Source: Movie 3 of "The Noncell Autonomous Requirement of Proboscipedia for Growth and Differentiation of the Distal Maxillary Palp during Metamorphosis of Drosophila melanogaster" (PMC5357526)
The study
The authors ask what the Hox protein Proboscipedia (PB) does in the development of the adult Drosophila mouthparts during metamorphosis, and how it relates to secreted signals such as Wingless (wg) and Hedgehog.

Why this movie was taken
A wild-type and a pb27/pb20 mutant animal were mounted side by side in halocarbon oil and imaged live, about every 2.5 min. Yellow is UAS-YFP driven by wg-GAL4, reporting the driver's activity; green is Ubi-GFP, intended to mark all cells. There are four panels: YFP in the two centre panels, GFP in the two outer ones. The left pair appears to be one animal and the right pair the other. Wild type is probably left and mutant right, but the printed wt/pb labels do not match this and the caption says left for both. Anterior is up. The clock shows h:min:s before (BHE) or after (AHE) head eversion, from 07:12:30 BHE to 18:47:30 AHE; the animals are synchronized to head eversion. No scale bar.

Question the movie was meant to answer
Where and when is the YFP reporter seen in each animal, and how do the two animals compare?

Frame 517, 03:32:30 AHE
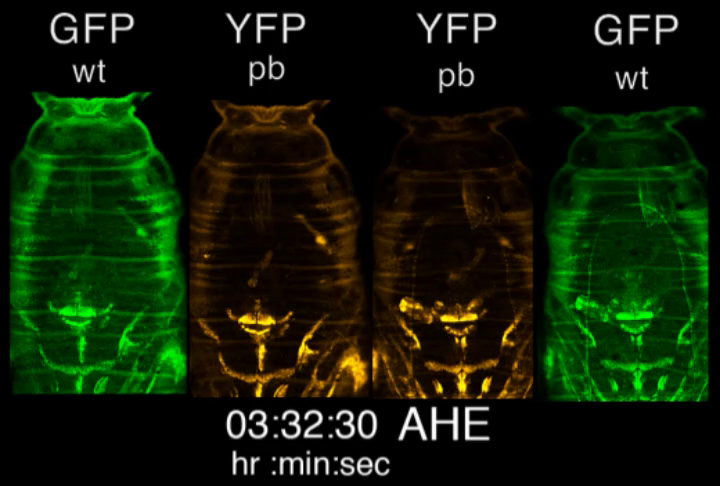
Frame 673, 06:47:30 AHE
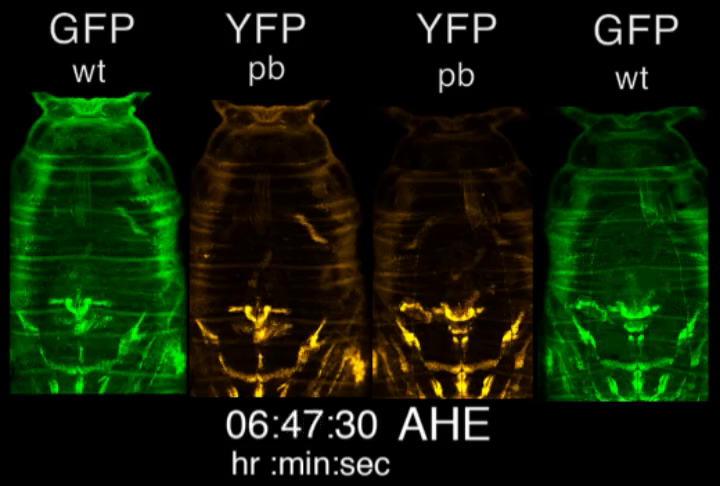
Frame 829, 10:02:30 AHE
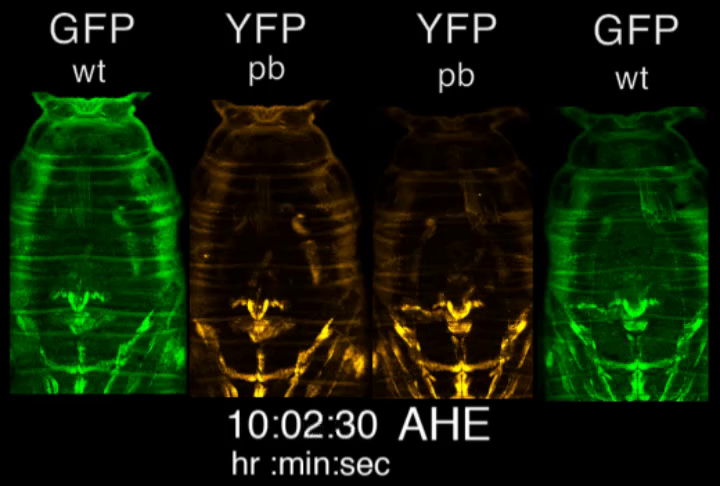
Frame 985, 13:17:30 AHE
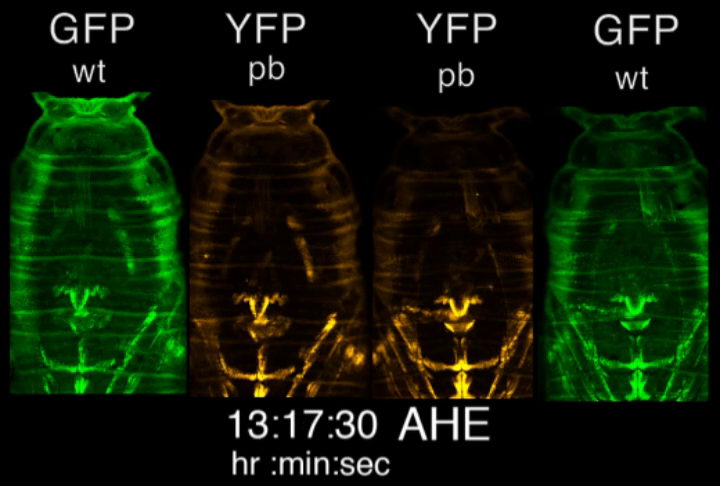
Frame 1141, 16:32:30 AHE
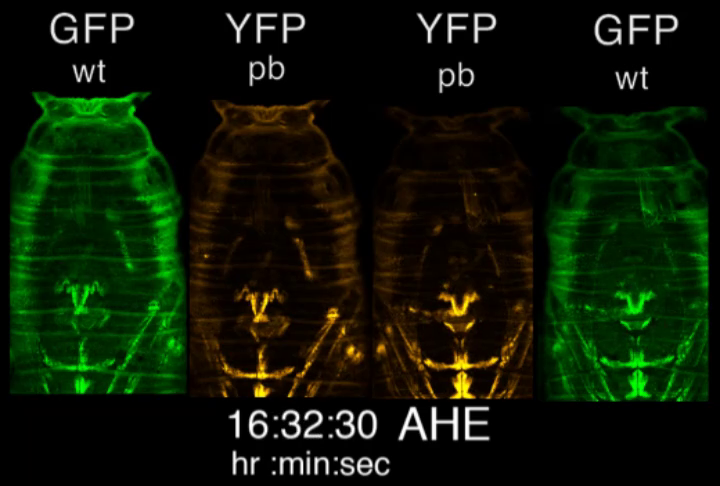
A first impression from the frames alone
A long wg-GAL4-positive process springs out of the mouthparts about 45 minutes after head eversion and never resolves. Seen: the right animal's V-shaped mouthpart domain loses one arm. Within about 5 minutes (00:42:30 to 00:47:30 AHE) a long, knobbed labelled process lies sideways there. It becomes a loop, then a line, then faint beads, and lasts to the end. The left animal has only short, paired arms. Known: pb nulls form legs in place of labial palps. Inference: already labelled, mis-specified palp tissue was held folded and popped out under hemolymph pressure, so the pb phenotype may first show as a mechanical event well after the main eversion. The one-sidedness is unexplained; the other side may be trapped, or the pop-out may be an accident of unfolding.

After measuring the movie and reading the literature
Mutant fly mouthparts push out late side processes
In both of the two filmed fly pupae lacking the proboscipedia gene, but in neither normal partner, a stubby process came into view beside the mouthparts 20 to 47 minutes after the head had turned out, on one side in one animal and on both sides at different times in the other.

What could not be tested comes first: no leg marker, no depth-resolved images and only two mutants, so identity and mechanism are inferred.

Flies without proboscipedia are known to grow legs where labial palps should be. The first reader saw a labelled process spring out beside the mutant's mouthparts about 45 minutes after head eversion.

The event is real. In Movie 3 the right animal's V-shaped wg-GAL4 domain is near-symmetric at 25 min. Over the next 17 min its image-left arm shortens and a small fragment lies beyond it, so the change is not wholly sudden. Between 42:30 and 47:30 a roughly 35-pixel process lies sideways. Signal beside the cup rises from 32 to 82 in the YFP panel and 60 to 94 in the GFP panel, with the mirror side flat. The body moves at most 0.6 pixel; the wild-type neighbour shows no step. The process then fades to about a third.

Movie 4 shows a second pb mutant, carrying hh-GAL4. Processes appear on both sides: left by 20-22.5 min, right between 37.5 and 42.5 min, where YFP rises from 2.8 to 16.6. The left time rests on images; its YFP and GFP boxes show no clean step, and the right GFP box rises gradually before its last jump. The wild-type partner keeps a compact mass.

The count is 2 of 2 mutants against 0 of 2 wild-type animals, 3 of 4 mutant sides, 2 of 3 processes with a measured step, and unequal left and right times in one animal. That supports a repeat, not a rule.

The process is not the maxillary palp, which the authors arrow elsewhere in both animals. Position, genotype and the adult in Fig 1B point to a labial appendage transformed towards leg. Speed and the shortening arm favour movement of existing tissue over growth, but eversion, unfolding and swinging into view cannot be separated. Normal leg discs give a precedent for halted elongation and later release (PMC6589077), in cultured early-prepupal discs.

The paper's text does not mention the process; Fig 6C,D and G,H show it unmarked. The nearest paper opened, PMC8580299, reports the transformation; what remains new is the time and manner of emergence. Searches covered open papers only.

Verdict: confirmed and repeated once, modest in weight. More genotyped animals with a leg marker and image stacks would settle it.

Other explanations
The readings overlap, so these are not exclusive shares.
1. Tissue already outside but folded or out of the imaged depth, which swings into view (about 30%). For: the arm is visible and shortening before the step; projections cannot separate extension from swing. Against: in Movie 4 the left process looks longer in frame 433 than in 430 (images only). It would change 'eversion' to 'flip'.
2. Accidental unfolding or mounting-related fault unrelated to genotype (about 20%). For: one-sided in Movie 3; n=2. Against: present in 2 of 2 pb and 0 of 2 wild-type animals, which is too few to exclude chance.
3. Larval debris, trachea or mouth-hook tissue (about 8%). For: it fades and beads. Against: stays attached to the mouthpart base for 18 h; processes are labelled by wg-GAL4 in one animal and hh-GAL4 in the other; a different dim midline object is present in both animals of Movie 3.
4. Maxillary palp or antenna (about 5%). Against: palps are seen separately on both sides.
5. Codec, splice or channel artefact (<3%). Against: same step in both panels, bodies static. The GFP panel probably contains YFP bleed-through, so it is not independent proof.

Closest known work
Nearest: PMC8580299 (opened, keyword passages only): pb nulls form prothoracic legs in place of labial palps; live pb-GAL4 imaging through head eversion at 20-min intervals. Same: the transformation and the stage. Left as new: when and how the mutant appendage comes into view, which the passages read do not describe.
PMC5357526 (source, opened): same animals; process visible but unremarked in Fig 6.
PMC6589077 (opened, keyword passages): leg discs elongate, halt under the peripodial epithelium, and evert fully after it opens. Same: halted then released appendage. Differs: normal thoracic legs, cultured early-prepupal discs.
PMC7718746 (abstract only): failed wing-disc eversion on loss of Polycomb-group genes. Same general kind, another disc.

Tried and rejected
Rejected: drift or splice; single-channel artefact; palp identity; one-sidedness as a fixed mutant feature (Movie 4 is two-sided).
Measurements that did not support a step: Movie 4 right GFP box, fraction >200, rises gradually 0.10 (frame 430), 0.18 (439), 0.23 (442, 445), then 0.32 (448), with 0.21 already at frame 424 from other tissue; Movie 4 left GFP box 0.12, 0.09, 0.15 at 427, 430, 433, no step. Movie 4 left YFP box 0.7, 2.8, 5.3 at 427, 430, 433, but 6.2 at frame 415 from other tissue, so left timing rests on images. Movie 4 wild-type YFP boxes fall over the same period (left 19.3 to 1.0, right 23.6 to 1.6, frames 427 to 448), so they show no rise but are not a flat baseline.
Not testable here: hemolymph pressure, a trapped other side, leg identity.

